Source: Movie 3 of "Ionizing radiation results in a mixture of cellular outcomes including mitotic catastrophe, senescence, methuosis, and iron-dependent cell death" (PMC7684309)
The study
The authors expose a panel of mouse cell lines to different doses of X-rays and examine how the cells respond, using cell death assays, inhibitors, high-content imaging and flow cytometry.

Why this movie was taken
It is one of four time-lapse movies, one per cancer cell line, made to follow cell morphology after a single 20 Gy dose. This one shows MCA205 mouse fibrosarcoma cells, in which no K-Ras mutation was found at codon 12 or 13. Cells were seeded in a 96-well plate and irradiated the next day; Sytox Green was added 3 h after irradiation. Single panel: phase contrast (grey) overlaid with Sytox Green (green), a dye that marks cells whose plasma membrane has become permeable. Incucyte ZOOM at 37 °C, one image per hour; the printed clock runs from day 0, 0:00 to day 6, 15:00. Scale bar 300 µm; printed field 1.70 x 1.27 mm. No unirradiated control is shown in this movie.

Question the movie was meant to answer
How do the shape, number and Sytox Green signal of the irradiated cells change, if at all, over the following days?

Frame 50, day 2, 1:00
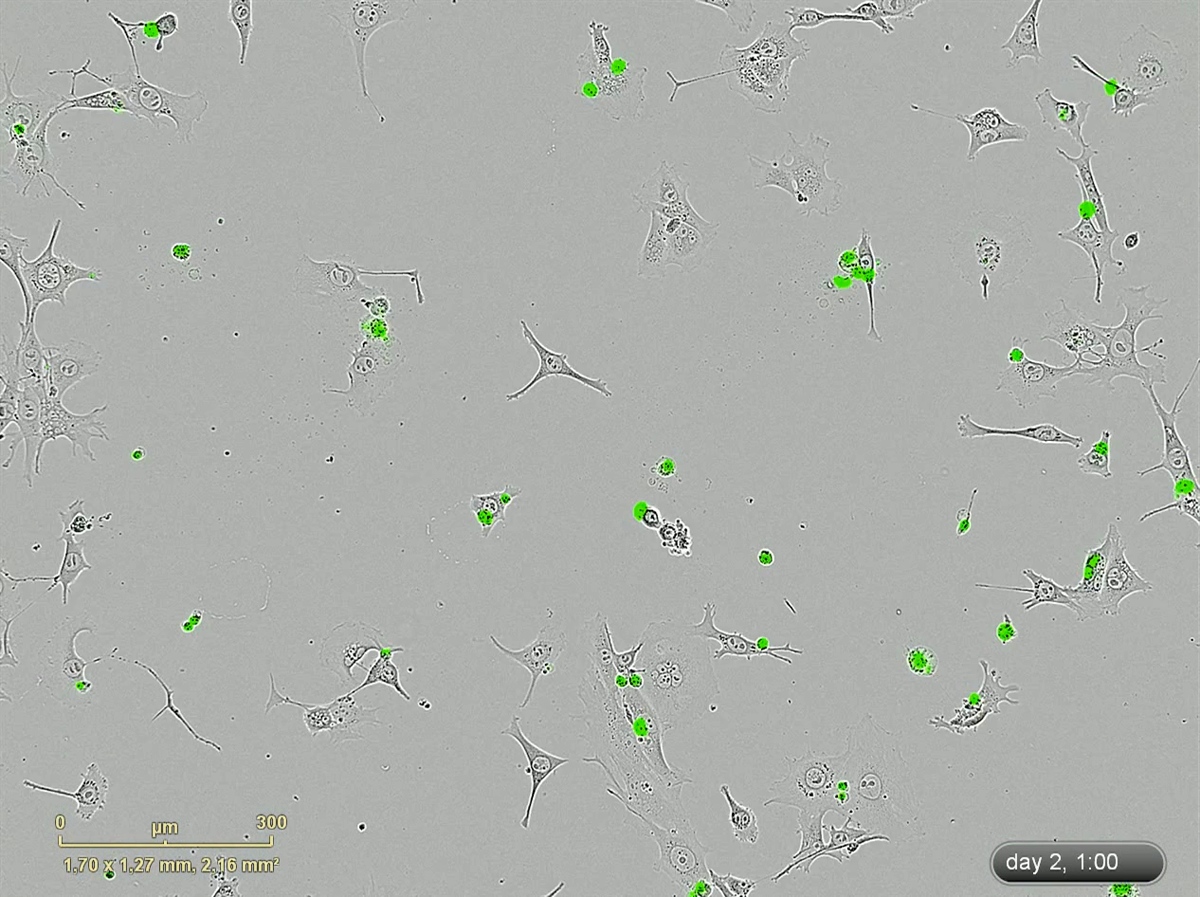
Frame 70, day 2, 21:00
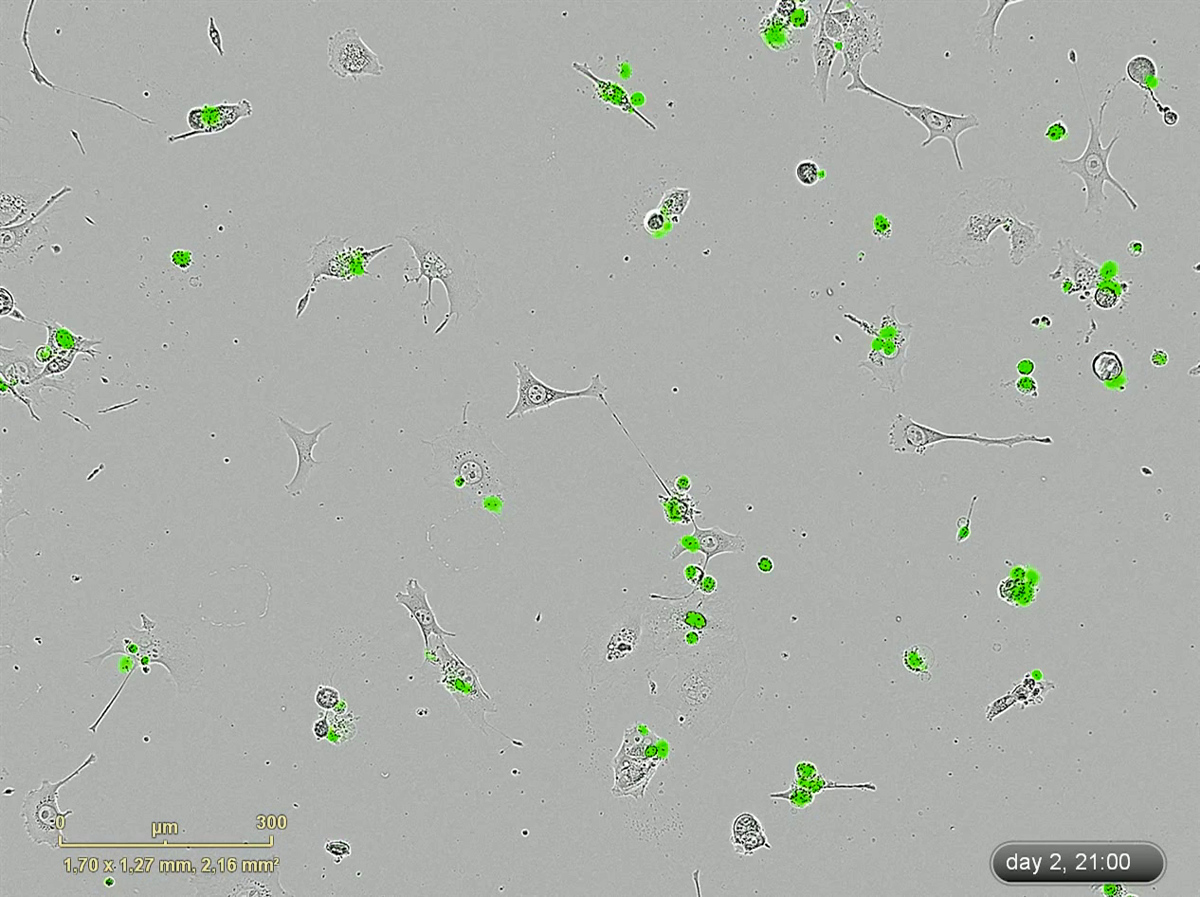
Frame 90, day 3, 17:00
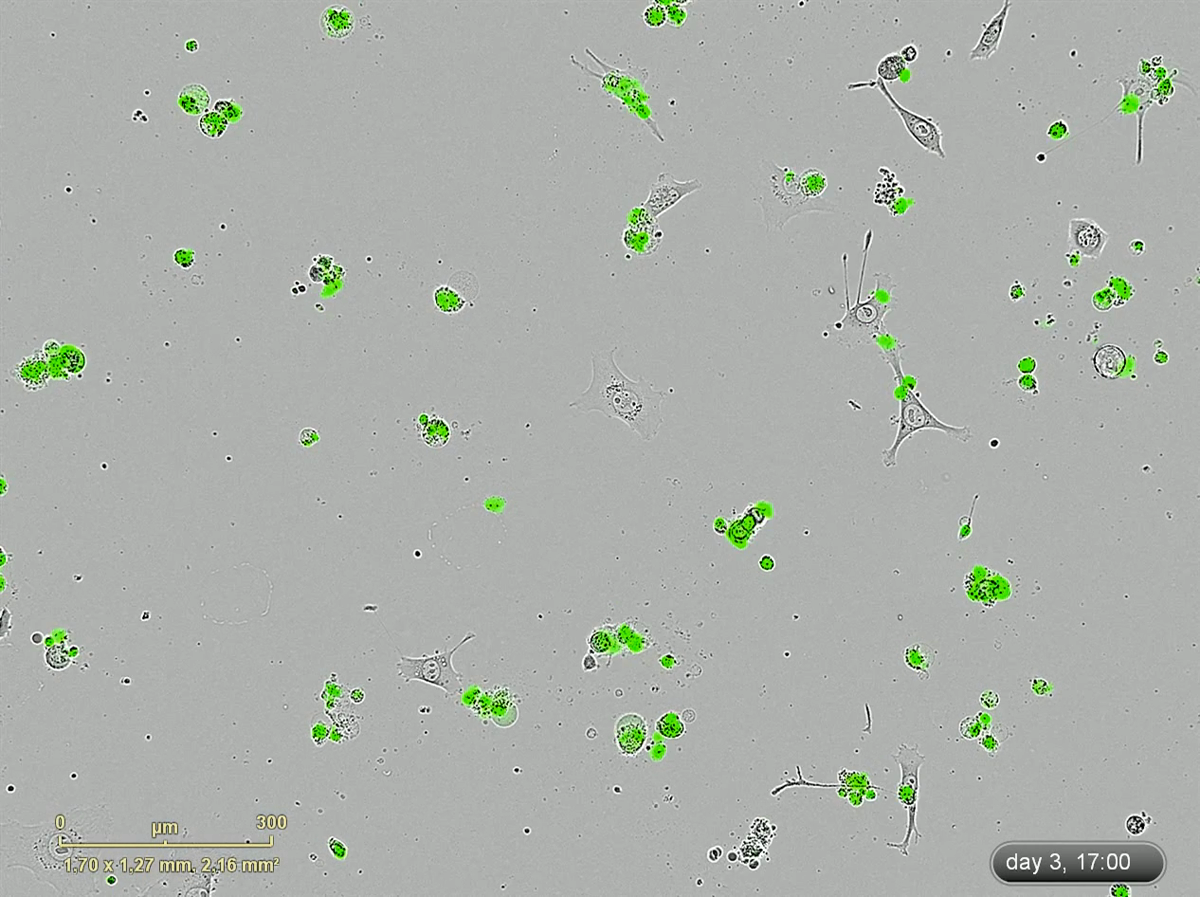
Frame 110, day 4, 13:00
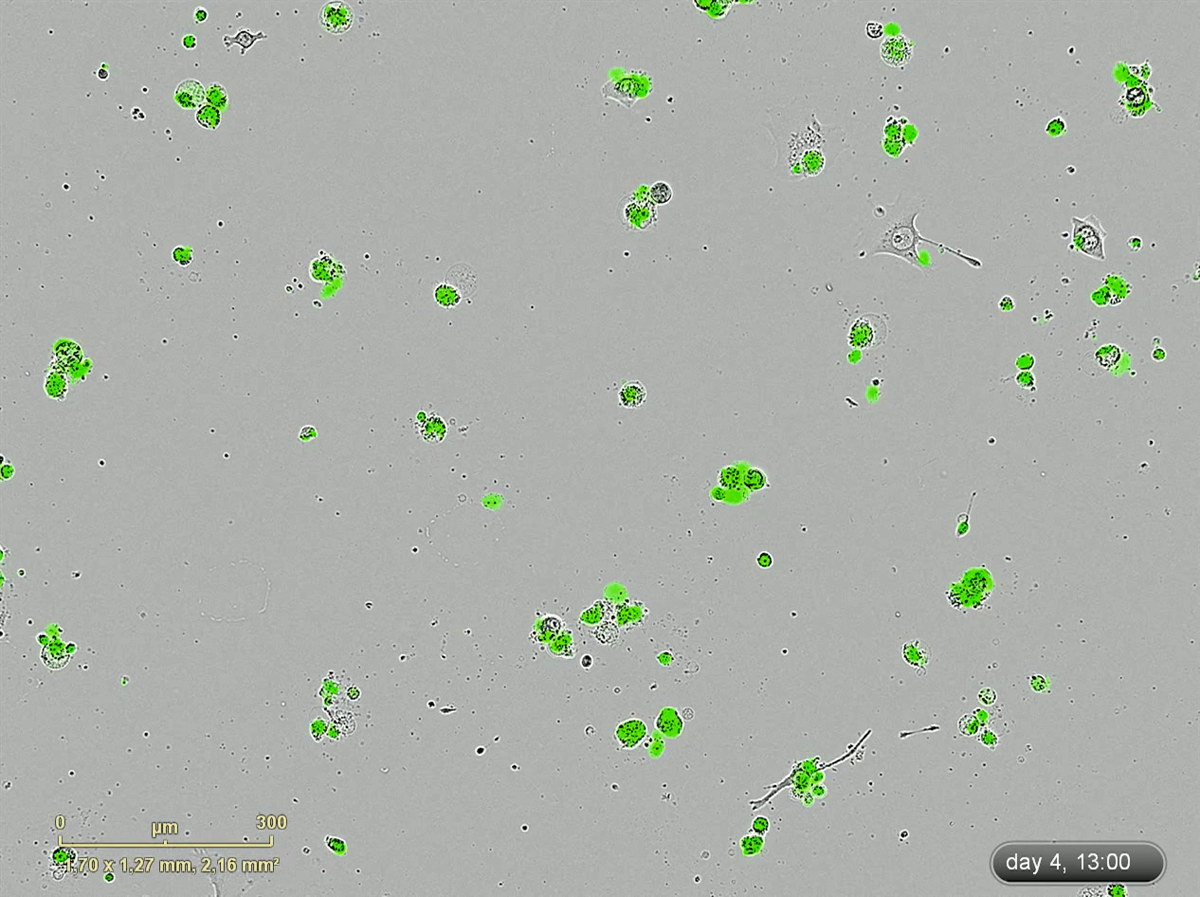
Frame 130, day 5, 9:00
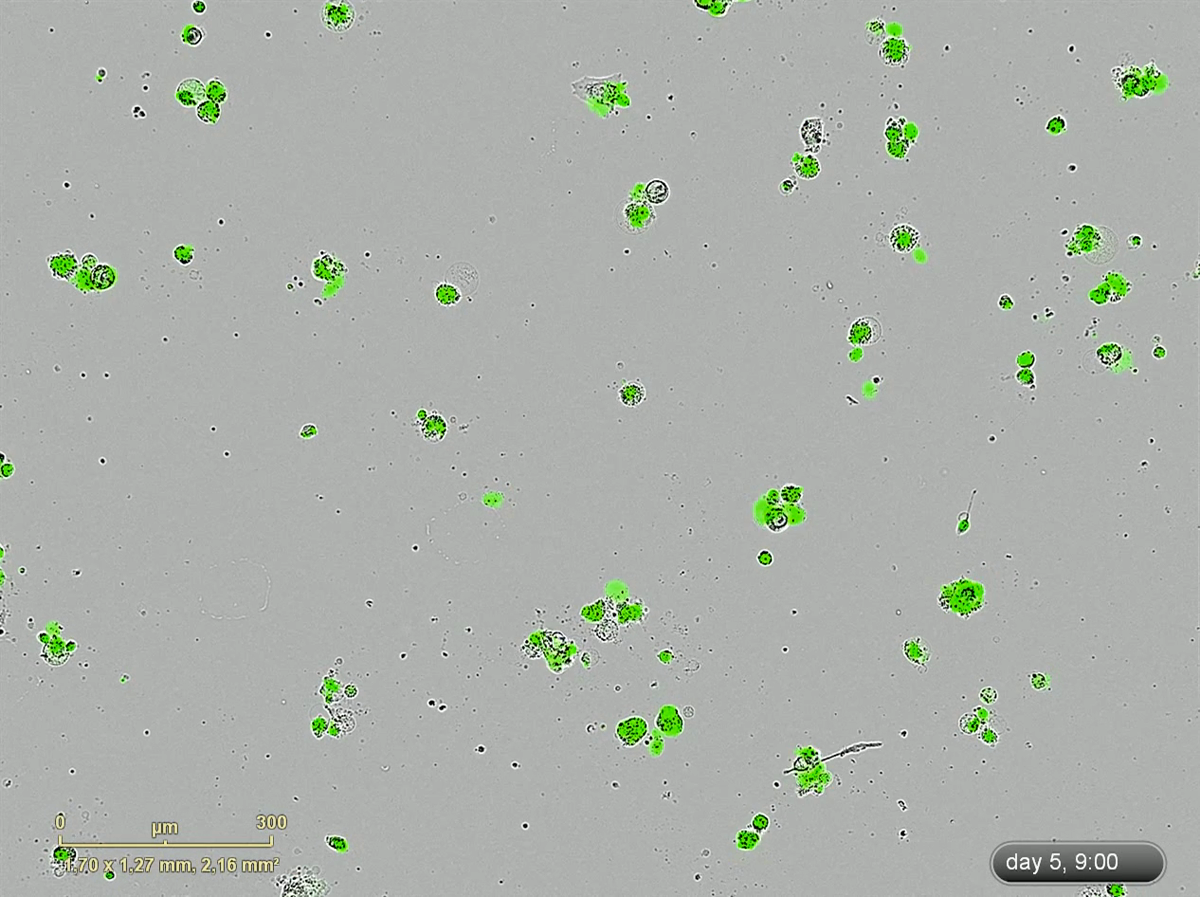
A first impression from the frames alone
A subset of dying cells forms large clear vacuoles or balloons, although no K-Ras codon 12 or 13 mutation was found. In the frames, a few cells develop large phase-clear compartments before staining. The upper-left cell partly re-spreads around them for hours, which ordinary apoptotic blebbing does not explain. From established knowledge, methuosis is a vacuolating death caused by macropinosome accumulation and classically driven by active Ras. It is therefore inference, but testable, that irradiation provokes a methuosis-like route here without a codon 12 or 13 mutation. Oncosis, swollen lysosomes and surface blebs seen from above are alternatives. Codon 12 and 13 genotyping does not exclude other Ras pathway activation.

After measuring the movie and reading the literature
A few irradiated fibrosarcoma cells fill with vacuoles
In one film of mouse fibrosarcoma cells given 20 Gy of X-rays, two of the three cells pointed out (and about five in the whole field) really do hold large clear vacuoles for hours, the third shows a balloon at the moment of death, and the paper already reports sporadic vacuolated cells in this K-Ras-unmutated line.

Whether these vacuoles are macropinosomes, and whether radiation causes them, cannot be tested in this movie: it has no fluid tracer, no organelle marker and no unirradiated control.

The first reader reported that a few irradiated MCA205 cells make large clear compartments before they stain, and suggested a methuosis-like route without a K-Ras codon 12/13 mutation.

Two of the three cited cells hold up. The upper-left cell re-spreads at frames 81-83 with compartments up to about 200 µm2, rounds, blebs at frame 85 and is Sytox-positive at frame 86. Its measured growth is not steady: 128-159 µm2 was also found at frames 74-75. The right-hand sphere gains a clear interior of about 580 µm2 by frame 78 and collapses near frame 96. A Sytox-positive body covers part of it early on, so 'before staining' is less certain there. The third case fails: the compact cell's clear ovals look like two nuclei, and its balloons at frames 117-118 lie outside the cell and appear within about an hour of staining. At least six other candidate death events show such balloons.

About five internally vacuolated cells were found in the field. A detector gave 6 hits in MCA205 against 57 in 71-7, 60 in CT26 and 81 in MUCC. Its montages show mostly real vacuoles, but it undercounts, is not normalised per cell, and its relaxed version also picks up nuclei and debris. It supports only that vacuolation is rare in this MCA205 movie.

The source paper already makes the point. It reports sporadic vacuolated cells in irradiated 71-7 and MCA205, citing Fig. 7b,c and the movies, and suggests K-Ras independence. Fig. 7b plots a small rise, not marked significant, in MCA205. Fig. S6 shows no MCA205 vacuoles. Ras-independent methuosis is known for small molecules.

Vacuole identity stays open. Macropinosomes, swollen endolysosomes, a vacuole linked to an engulfed neighbour or the giant vacuole of a detached cell look alike in phase contrast. Four of five vacuolated cells have Sytox-positive bodies on or in them, but so do many survivors, uncounted. The one cell with a clean sequence blebs before staining, which fits non-apoptotic methuosis poorly.

Verdict: real but rare vacuolation, mixed with terminal ballooning, and already in the source. Dextran with LAMP1, an unirradiated movie and a caspase inhibitor would decide the rest.

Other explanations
(a) Surface blebs/oncosis seen from above. For: fits the compact cell (balloons outside the outline). Against for A and B: compartments inside the outline, lasting hours. Explains all three: 0.05.
(b) Vacuole left by, or formed beside, an engulfed dead neighbour (compare PMC10669708). For: 4 of 5 vacuolated cells (sphere, 1113,299, 662,198, 626,752) have Sytox+ bodies on or in them. Against: cell A has none; no corpse was seen to clear inside a vacuole; many non-vacuolated survivors also carry debris, and their frequency was not counted. Some cells: 0.25.
(c) Giant single vacuole of a detached, rounded cell (compare PMC11542918). For: the sphere. Against: that paper finds it mainly in cells of secretory tissues with actin disrupted; A is attached and has several vacuoles. Sphere only: 0.2.
(d) Swollen late endosomes or lysosomes. Phase contrast cannot tell: 0.3.
(e) Nuclei taken for vacuoles: likely for the compact cell before f116, not for A.
(f) Focus, display or splicing artefact: <0.03; compartments persist and move with the cells.

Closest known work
Nearest: PMC7684309 (opened; the source): same line, dose, morphology and K-Ras-independent suggestion; these individual cells are not illustrated. Left as new: only the frame-by-frame course of one cell and the correction that the compact cell is terminal ballooning. PMC4329815 (opened, passages): Ras-independent methuosis by the small molecule MIPP; drug, not radiation. PMC7948989 (opened, passages): senescence-associated vacuoles through LY6D/Ras macropinocytosis. PMC10669708 (opened, passages): doxorubicin-senescent MCF7 cells keep a seemingly empty vacuole after engulfing neighbours. PMC11542918 (opened, passages): giant single vacuole in detached epithelial cells. PMC5216131 (opened, passages): blebbing followed by membrane ballooning in secondary necrosis. PMC5342458 and PMC5343895 seen only as search results.

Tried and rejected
Two other upper-left objects (about 330,270 and 440,290) were first taken for the reported cell; they are a corpse-bearing blebbing cell and a blebbing cell with an external balloon. The detector then located the real one. Ring fitting of the sphere was unstable (f63, f74, f96) and was replaced by mask area. The 82 candidate Sytox onsets contain moving corpses and repeats and were used for viewing, not as a rate.

